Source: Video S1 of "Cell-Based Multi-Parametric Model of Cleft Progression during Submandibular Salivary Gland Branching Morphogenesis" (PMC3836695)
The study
The authors build a cell-based computer simulation of how the epithelium of the early embryonic salivary gland changes shape, and use time-lapse films of cultured mouse tissue to set its spatial and time scales.

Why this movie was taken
It is one of the reference films of real tissue used for measurements. It shows a salivary gland epithelial rudiment from an embryonic day 12 (E12) CD-1 mouse. At E12 the epithelium is a single bud on top of a stalk. The surrounding mesenchyme was removed with dispase and microdissection, and the rudiment was cultured in Matrigel with EGF and FGF7. No inhibitor is described for this film. There is no fluorescent marker: the grey image is a near-DIC view made with the 543 nm laser of a confocal microscope (20X objective, 5 µm sections). Single panel, 120 frames, one every 10 min, for 20 h. There is no printed clock or scale bar, and the µm per pixel of this file is not stated.

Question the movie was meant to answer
Does the outline of the epithelium change over 20 h without mesenchyme, and if so where, when and by how much?

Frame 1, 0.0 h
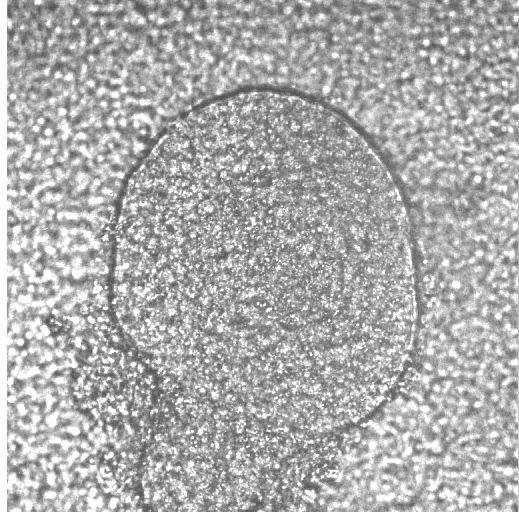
The epithelial bud of an E12 mouse submandibular gland sits here as one smooth, unbranched end bud on a broad stalk, the future duct. At this stage the bud is a solid mass: an outer layer of columnar cells lies on basement membrane around more loosely packed inner cells, all joined by E-cadherin. In the intact gland, mesenchyme supplies FGFs and matrix. The epithelium proliferates, fibronectin assembles at narrow sites on its surface, and actomyosin contraction helps deepen these into clefts that split the bud. Here dispase has stripped away the mesenchyme and probably much of the original basement membrane; Matrigel offers laminin-rich matrix, while EGF and FGF7 replace part of the growth signal. The test is whether epithelial cells can reshape their own border.

At the start the bud shows no cleft: its margin is sharp and convex from the tip round both flanks, turning inward only at the neck, where bud meets stalk. That inward bend is existing anatomy and should not be counted as a new cleft. Granular clumps beside the neck and stalk are probably leftover mesenchyme or cells damaged in dissection, so they could influence this region locally. Individual cells, and the two cell populations, cannot be distinguished without a label.

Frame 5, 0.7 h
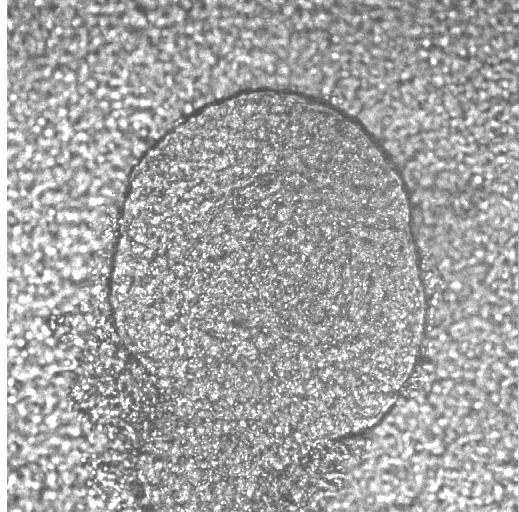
The bud is already shifting its shape slightly, but no cleft has begun. The flank opposite the granular clumps bulges outward just above the neck by about 2-3% of the bud's width, gradually over the 40 minutes. Its lower margin also advances toward the stalk, making the inward turn at the neck crisper, while the shoulders on both sides of the tip flatten slightly and the tip barely moves. The surrounding gel stays in place, so this is not drift of the whole field.

Forty minutes is short for cell division to produce such a lopsided change. More likely, cells are being redistributed as the freshly dissected tissue relaxes, settles and re-adheres to Matrigel, with surface tension and actomyosin contractility reshaping it. The stalk edge beside the clumps loses definition, so some tilt or sinking through the focal plane could contribute. The sharper neck is an existing bend becoming clearer, not a cleft.

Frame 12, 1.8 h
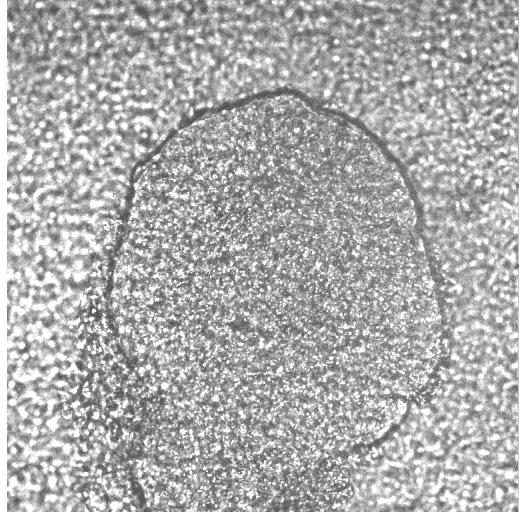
The epithelium begins to make its border uneven without mesenchyme, but it has not yet cut a lasting cleft. Low on the flank opposite the clumps, just above the neck, the margin kinks from about 1.0 h where granular material clings. The flank above pushes outward by about 5% of the bud's width while the kink itself moves out only about 2%, so the dent forms mainly because tissue advances past a slower point, perhaps one held by matrix or local contraction. A dark line seems to run inward from the kink, but the same shadow was there before the kink formed and does not move with the tissue, so it is no evidence of a deep fold. The granular material could also restrain the border.

This one-sided advance widens the bud by about 6%. Elsewhere the smooth margin becomes faceted: the tip peaks, with shallow dips beside it and on both upper flanks. Uneven cortical tension or matrix adhesion could produce these dips, but many may not deepen. Such directional change within about an hour still suggests cell rearrangement more than proliferation.

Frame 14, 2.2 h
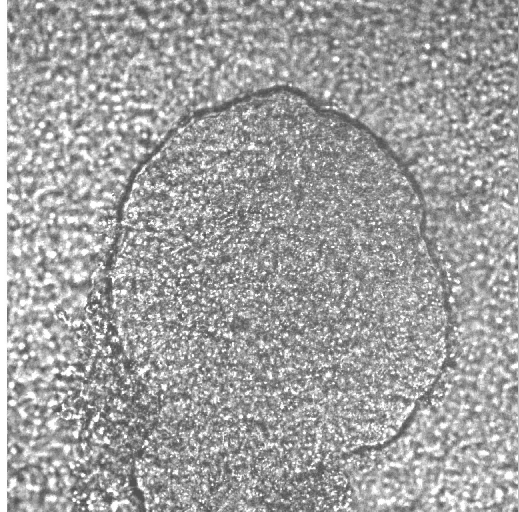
The epithelium is levelling its first dent as it keeps spreading. Low on the flank opposite the clumps, the tissue just below the kink bulges outward by about 3% of the bud's width, leaving only a shallow concavity by 2.2 h. The kink was probably a passing unevenness in an advancing margin, without enough matrix or contractile anchorage to hold it. The bud gains almost another 2% in width and is now about 11% wider than at the start, still mostly on this side, which fits cells settling and spreading against Matrigel.

Higher on the same flank, a dip becomes a clearer notch, about 2% deep, as tissue on both sides moves outward. The dip beside the tip also sharpens, while the opposite shoulder rounds out. Both dips remain shallow, so they could be new cleft sites or level out in the same way.

Beside the neck, the clumps now look more ragged and threadlike, perhaps because surviving mesenchymal cells are moving or spreading.

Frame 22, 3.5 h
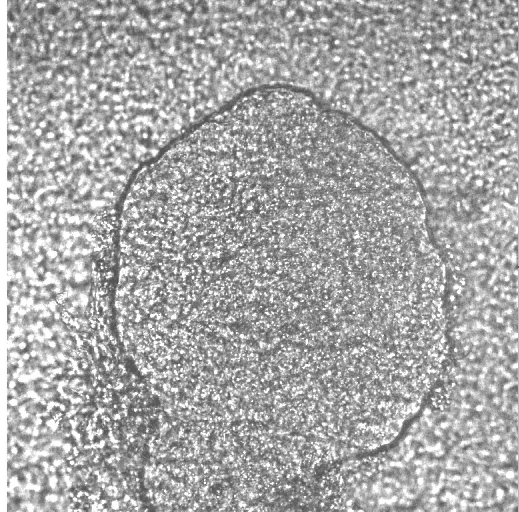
The bud is now rounding off from its stalk on the clump side, while overall widening has stalled. The flank margin there curves progressively inward until, by 3.4 h, it can be followed into a distinct neck, and the stalk edge shifts inward by about 3% of the bud's width. This could be contraction at the bud-stalk junction or squeezing by adherent cells, although part of it is an existing edge coming into focus. It is neck sharpening, not a new cleft.

The clumps become streaks aligned along this flank and reach farther toward the tip. That supports surviving, elongating mesenchymal cells, so the preparation is probably not purely epithelial.

The tip broadens, while the neighbouring upper flank on the clump side sinks inward by roughly 3%, leaving a long flat facet ending in a small kink at the shoulder. Tissue is probably being redistributed under uneven tension. The dip beside the tip persists; the opposite flank's notch lies slightly nearer the stalk without clearly deepening. Neither is yet an established cleft.

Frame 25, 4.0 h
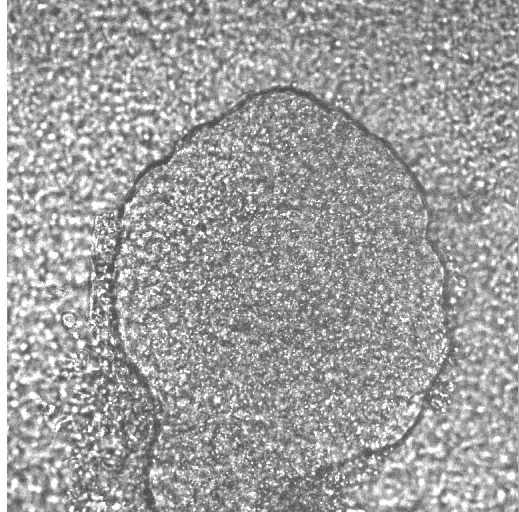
The epithelium is separating bud from stalk more distinctly while its crown loses roundness. On the clump side, its border becomes continuous through the neck by 3.9 h, and the stalk edge sits another 2-3% of bud width inward. Opposite, the bud's lower margin can be followed farther beneath it. Contraction at the junction could narrow the neck, but much of this is probably an edge coming into focus.

Along the flank, the elongated material has consolidated into a strip with a distinct outer edge, as adherent mesenchymal cells might if they spread and align; a rounded, cell-like body beside it is of uncertain fate.

The tip narrows, and the clump-side shoulder and upper flank retreat another 2-3%, turning the flat facet into shallow scallops. With maximum width unchanged, local tension or cell rearrangement fits better than growth. The dip beside the tip has largely smoothed out, making it a second failed candidate; the opposite flank's notch persists without clear deepening.

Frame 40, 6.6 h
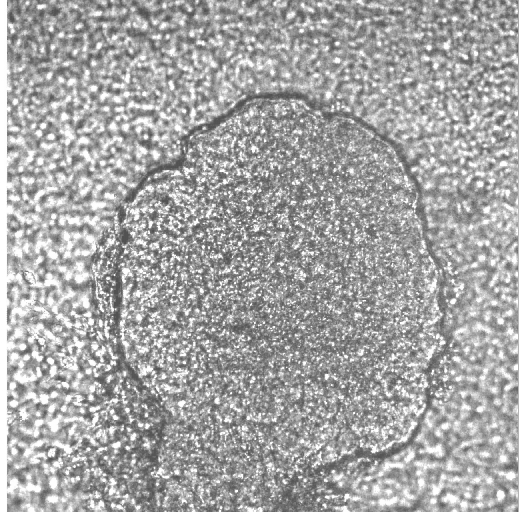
The epithelium is now indenting its crown at a more persistent site, the clump-side shoulder. Small scallops there at 4.4 h become a distinct notch by about 5.0 h and merge by 6.6 h into one narrow indentation, about 3% of bud width deep, between two rounded shoulders. It is the strongest cleft candidate yet, though still shallow. The bud meanwhile draws in: its maximum width falls by about 2%, the tip drops 1-2% and the clump-side crown retreats about 3%. Indentation while the visible outline shrinks favours local contraction, matrix anchorage and cell rearrangement over growth.

The dip beside the tip, which I called failed, returns, fluctuates, then sharpens, suggesting that this site stays mechanically weak or tethered. Opposite the clumps, the mid-flank notch shallows to about 1% by 4.5-5 h, then regains about 2% as a gentler bend, while a broader hollow forms lower down beside the adherent granular material.

Beside the neck, streaks fan into the gel, probably mesenchymal cells spreading or migrating. The neck barely narrows further, and its blurred stalk edge makes small changes there unreliable.

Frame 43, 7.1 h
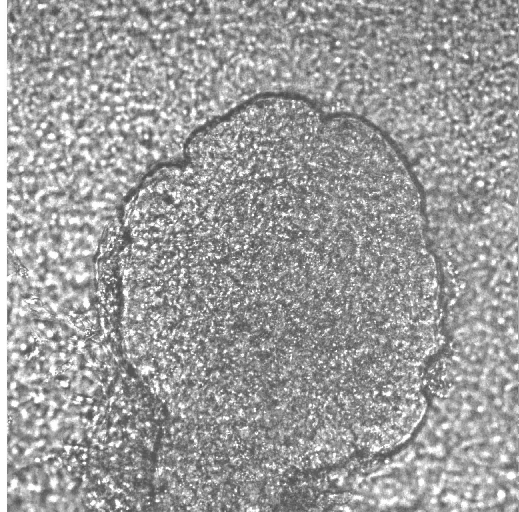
The epithelium is now holding two indentations on its crown and starting a third on the clump-side flank, rounding the tissue between them as expected if lobes advance around restrained points. At the clump-side shoulder, the notch floor stays almost fixed while the lips on both sides become rounder and the lower one rises slightly, giving a hooked, crisper cleft that is only marginally deeper. The dip beside the tip sharpens progressively into an angular notch as the adjoining shoulder rounds. On the clump-side flank, the border dents inward by about 2% of bud width where the adherent strip begins, so cells or matrix in the strip might tether it. Matrix anchorage or local contractility could hold all three floors, but this film cannot separate them.

Opposite the clumps, the upper flank moves outward by no more than about 1%, and the mid-flank bend below it keeps its depth of about 2%, so this shallow site survives. Lower down, the broad hollow tightens into a sharper recess between two lips, still filled with granular material; that debris or adherent cells could restrain the border, so it is less secure evidence of autonomous clefting.

The neck shows no convincing narrowing. Nearby streaks change arrangement and one reaches the flank strip, consistent with motile residual mesenchymal cells.

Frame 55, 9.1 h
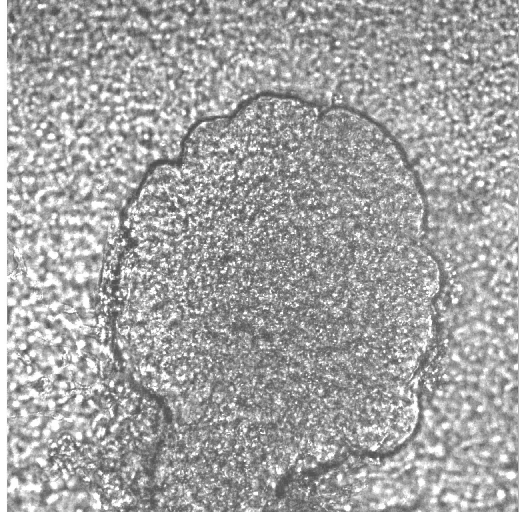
The epithelium is now subdividing its surface into several small lobes without getting wider, so redistribution of cells around restrained points explains more than net growth. On the crown, a new notch appears by 7.4 h between the tip and the clump-side shoulder and persists, marking off a lobule roughly 15% of the bud's width. The shoulder notch holds, the dip beside the tip tightens into a short slit, and the clump-side flank dent deepens slightly to about 3%. All remain only a few percent deep: sites are multiplying faster than they deepen, probably through local contraction or matrix tethering.

Opposite the clumps, the mid-flank bend sharpens into a notch by 7.7 h, at the same place it has occupied since about 2 h. A second kink below it isolates a small lobe by 9.1 h. The lower, debris-filled recess instead becomes shallower after 8.4 h as its lips retreat about 3%.

Above the neck on the clump side, the bud bulges outward 1-2%, steepening the existing bend without clear stalk narrowing. Nearby streaks keep rearranging, as motile mesenchymal cells would.

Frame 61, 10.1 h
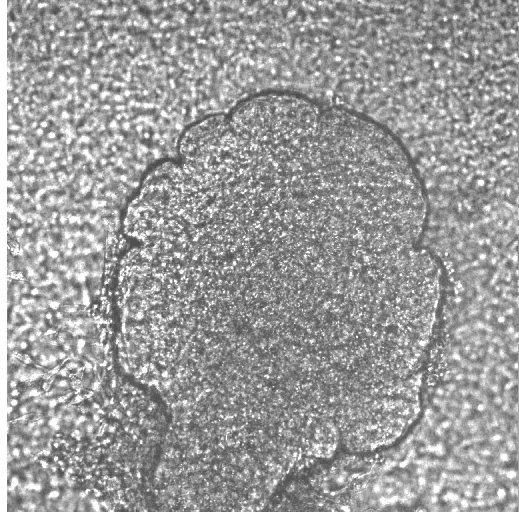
The epithelium is now consolidating its outline into fewer, rounder lobes, deepening some clefts while erasing others. On the clump-side flank, the dent first seen near 7 h deepens steadily from about 9.4 h into a narrow notch, roughly 6% of bud width. It lies where the adherent strip begins, so mesenchymal cells or their matrix may be tethering it, with local contraction another possibility. The crown lobules round up around their notches, but the slit beside the tip becomes shallower.

Opposite, the mid-flank notch sharpens to a similar depth. The kink below it and the debris-filled recess both flatten, merging that flank into one broad lobe; the small lobe I described at 9.1 h was therefore transient. Where bud meets stalk on this side, a new notch isolates a small bulge by 9.9-10.1 h, although changing focus may contribute.

Maximum width stays unchanged, still favouring cell rearrangement over net growth, though cells added to the outer layer could also buckle the border without widening it. Elongated, branching cells become clearer beside the clump-side neck, and another elongated cell with a long process appears beneath the opposite base of the bud by about 10 h, strengthening the case for surviving mesenchyme on both sides.

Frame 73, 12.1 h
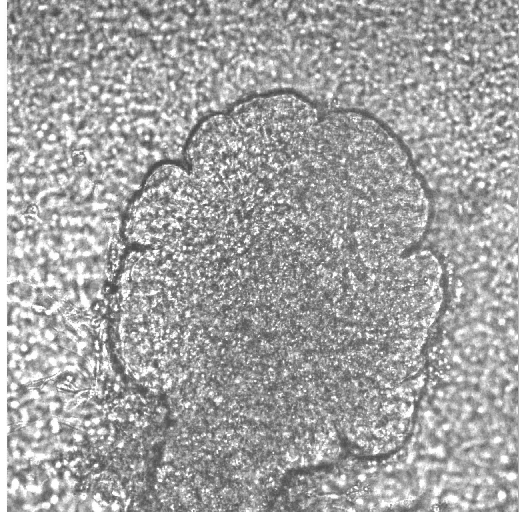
The epithelium now drives several clefts inward instead of only bulging around fixed points. The mid-flank notch opposite the clumps lengthens into a narrow slit as its floor moves inward about 4% of bud width, and the clump-side flank notch does the same by about 3%. The shoulder notch and the dip beside the tip deepen by 2-3%. At the base on the opposite side, the notch beside the stalk cuts in by about 3-4% and sets off the small bulge as a distinct lobe.

Floors that move inward need active local contraction or matrix-guided separation of cells, or an infolding outer layer, and the film shows none of these directly. Some lobes also advance by 1-2%, and from about 11 h the bud widens by nearly 2%, so growth can no longer be set aside. In other cultures of isolated salivary epithelium, division in the outer layers, with inner cells moving outward, was proposed to buckle the border into clefts (PMC5954160).

The crown notch on the clump side of the tip flattens, so its two lobules begin to merge. Opposite the clumps, the debris-filled recess reopens from about 11.1 h with a faint inward line, and the lobe below retreats slightly; my single broad lobe was premature, though a fold remains possible.

Beside the clump-side flank, elongated cells rearrange and small bodies appear farther toward the tip, probably migrating mesenchymal cells. The neck shows no reliable narrowing as its edge drifts in and out of focus.

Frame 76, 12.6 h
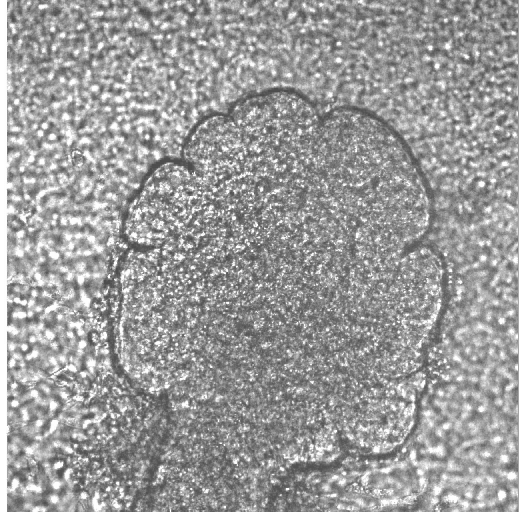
The epithelium mostly holds its clefts over this half hour and rounds the lobes between them. On the clump-side flank, the slit's floor advances by less than 1% of bud width while its mouth stays nearly fixed, so the rapid deepening there has slowed; the lobe above it rounds along the slit, as a freed surface would under tension. At the shoulder notch, the upper lip swells over the opening, giving a narrower, hooked cleft with little added depth. Beside the tip, the slit sharpens as the tip lobe's corner rounds down towards it.

The crown notch on the clump side of the tip sharpens again by 12.6 h, separating the two lobules, so my reading that they were merging was premature. Opposite the clumps, the mid-flank slit holds its depth; the inward line at the debris-filled recess also persists, weakening a brief fold as the explanation.

Maximum width is steady over this short time, too short to tell growth from rearrangement. Beside the clump-side flank, a rounded body appears by 12.3 h while nearby elongated cells become less distinct, either moving or leaving focus. Shifts in the stalk edges remain too focus-dependent to count as narrowing.

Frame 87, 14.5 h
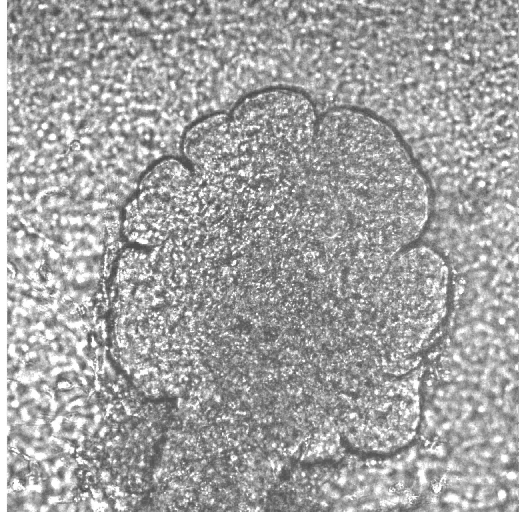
The epithelium is turning its clefts into boundaries between rounded lobes, with the fastest cleft now on the crown. The dip beside the tip lengthens into a vertical slit, mostly by 13.4 h, its floor descending another 3-4% of bud width while the tip lobe rounds beside it. The clump-side slit, the shoulder notch and the opposite mid-flank slit largely hold their depth, so clefts advance in turns, perhaps as contraction or matrix assembly varies locally.

Opposite the clumps, the lobe below the mid-flank slit swells outward by nearly 2% and rounds down into the recess, whose inward line has now lasted hours. That makes a true cleft more likely. This small widening could include proliferation, but rearrangement would suffice.

On the clump side, a dark line undercuts the bud at the neck by 14.5 h. It deepens the existing bend, though its late appearance may partly reflect focus. Fine processes reach into the gel and lie along the flank, as spreading mesenchymal cells would.

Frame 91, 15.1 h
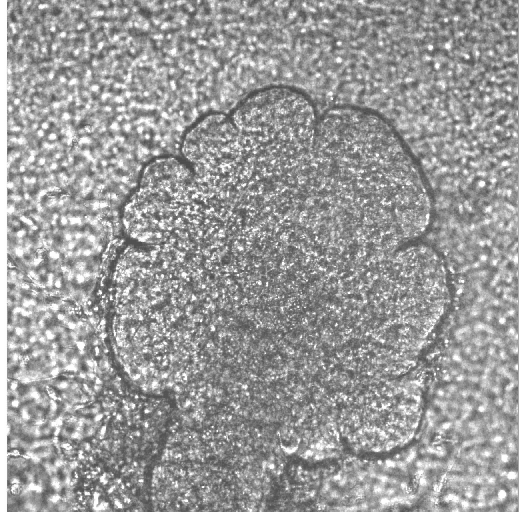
The epithelium is holding most of its clefts and adding fine subdivisions on the clump-side crown. The notch between the tip and the neighbouring lobule lengthens into a short hooked slit, its floor advancing 1-2% of bud width, mainly after 14.8 h. On the lobe just below the shoulder notch, an existing kink sharpens, perhaps starting another split. The opposite mid-flank slit also lengthens inward by 1-2% after a pause of more than two hours, while the slit beside the tip barely moves, so activity still shifts between sites, as locally varying contraction or matrix tethering could produce.

At the clump-side neck, the undercut stays visible throughout and joins a continuous stalk edge. That makes a brief focus effect less likely, but its floor does not advance, so this is a sharp bud-duct boundary rather than a deepening cleft. The line at the opposite recess fades somewhat; it may be opening or leaving focus.

Along the clump-side flank, the adherent strip bows outward and fine processes appear in the gel, consistent with motile mesenchymal cells.

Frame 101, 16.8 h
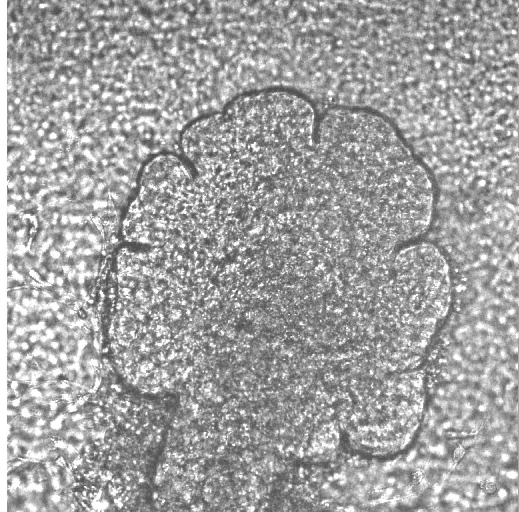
The epithelium is still choosing among its clefts, opening one while deepening another. On the crown, the hooked slit between the tip and the clump-side lobule relaxes to a shallow dip by about 16.0 h and stays that way, so the subdivision I described at 15.1 h was not stable. The margin between the two lobules flattens, as expected if local contraction eased before matrix could secure the floor. Beside the tip, the slit resumes its descent: its floor moves inward another 2% of bud width, mostly by 16 h, while its mouth stays nearly still. The shoulder notch may lengthen a little too.

Opposite, the upper flank shows a small kink by 16.0 h, where a brief one appeared near 13.6 h, and this time it persists while the tissue below bulges outward by 2-3%, a possible new split in the largest lobe. The clump-side slit holds, and the inward line at the lower recess is again distinct, weakening the idea that it was opening. The bud widens by about 1.5%, continuing a slow gain since about 11 h, so growth may be adding to rearrangement.

Beside the clump-side flank, the strip resolves into spindle-shaped cells with processes reaching past the flank slit, and others now spread through the gel beyond the lower lobe on the opposite side. They are probably migrating mesenchymal cells.

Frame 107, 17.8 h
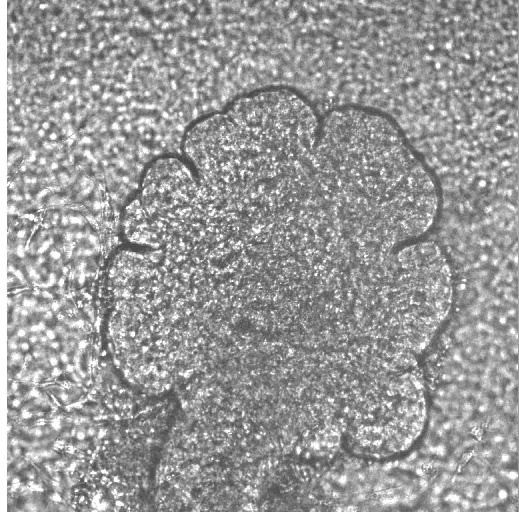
The epithelium now deepens some clefts mainly by pushing lobes outward. On the clump-side flank, the slit's floor stays within about 1% of bud width of where it has been since about 12 h, while the lobe below rounds outward by 1-2% against the adherent strip and lengthens the slit from outside. A fixed floor beside an advancing lobe suggests tethering plus local growth or rearrangement more than fresh contraction. The shoulder notch, by contrast, extends inward by 1-2%.

Opposite, the upper lobe pushes outward by about 1% and the mid-flank slit lengthens slightly at both floor and lip. The bud is about 1% wider overall, leaving room for a contribution from proliferation. Beside the tip, the slit's floor stays nearly put while its mouth opens into a wedge, as the tip lobe's corner rounds back. At the lower recess the notch at the border sharpens, although its inward line fades.

At the clump-side neck, the bud's underside changes from a flat shelf to a slope, making the undercut less abrupt without narrowing the stalk. Branched processes now extend farther toward the tip, probably from mesenchymal cells spreading through the gel.

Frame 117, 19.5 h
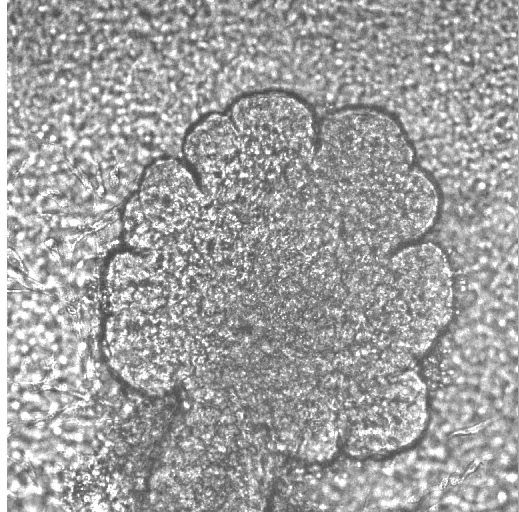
The epithelium is now splitting its largest lobe. The small kink on the upper flank opposite the clumps deepens progressively from about 18.2 h into a notch 2-3% of bud width deep, and both new lobes round up beside it. That supports the possible new split noted at 16.8 h. Established clefts keep extending inward: the shoulder notch by about 2-3%, the slit beside the tip by nearly 2% and the mid-flank slit by about 1%. The unstable crown notch between tip and lobule sharpens again with a faint inward line. Maximum width gains only about 1%, but this continues a slow rise since about 11 h; local contraction, matrix assembly and cell rearrangement could shape the clefts while growth adds tissue.

Elsewhere, the kink below the shoulder relaxes to a shallow bend by 19.5 h, so the split I suggested at 15.1 h has not progressed. The clump-side flank slit becomes fainter at its inner end, perhaps relaxing or leaving focus. Opposite, the small bulge beside the stalk becomes rounder and crisper, though focus may contribute. Spindle-shaped cells lie on both sides of the bud, some reaching the flank slit, so residual mesenchyme may still influence clefting.

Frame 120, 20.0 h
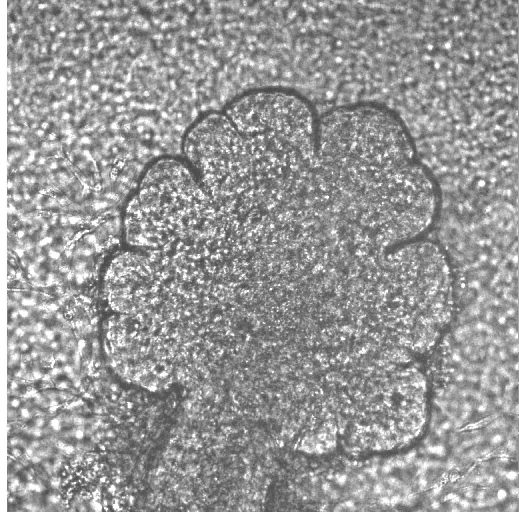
The epithelium starts one more split as the film ends, in the lobe below the clump-side flank slit. A faint kink in its border sharpens through 19.8 h into a notch 2-3% of bud width deep by 20.0 h, and the surface rounds on both sides. Local contraction or matrix assembly could do this, but adherent mesenchymal cells lie just outside, so tethering remains possible. The line between tip and lobule also reaches farther inward. The flank slit's inner end is distinct again, so its fading at 19.5 h was probably focus rather than relaxation. Crisper focus may exaggerate these changes, and the slight rise of the lower margins is equally uncertain.

Over 20 h, then, this rudiment reshaped from one bud into several lobes. It widened by about 11% within 3 h, drew in to about 7% above its starting width by 6 h, then from about 11 h slowly gained to end about 15% wider. Lasting clefts appeared from about 5 h, and the deepest reached roughly 15% of bud width. Bulk mesenchyme was not needed here, although surviving mesenchymal cells prevent a strictly epithelium-only conclusion.

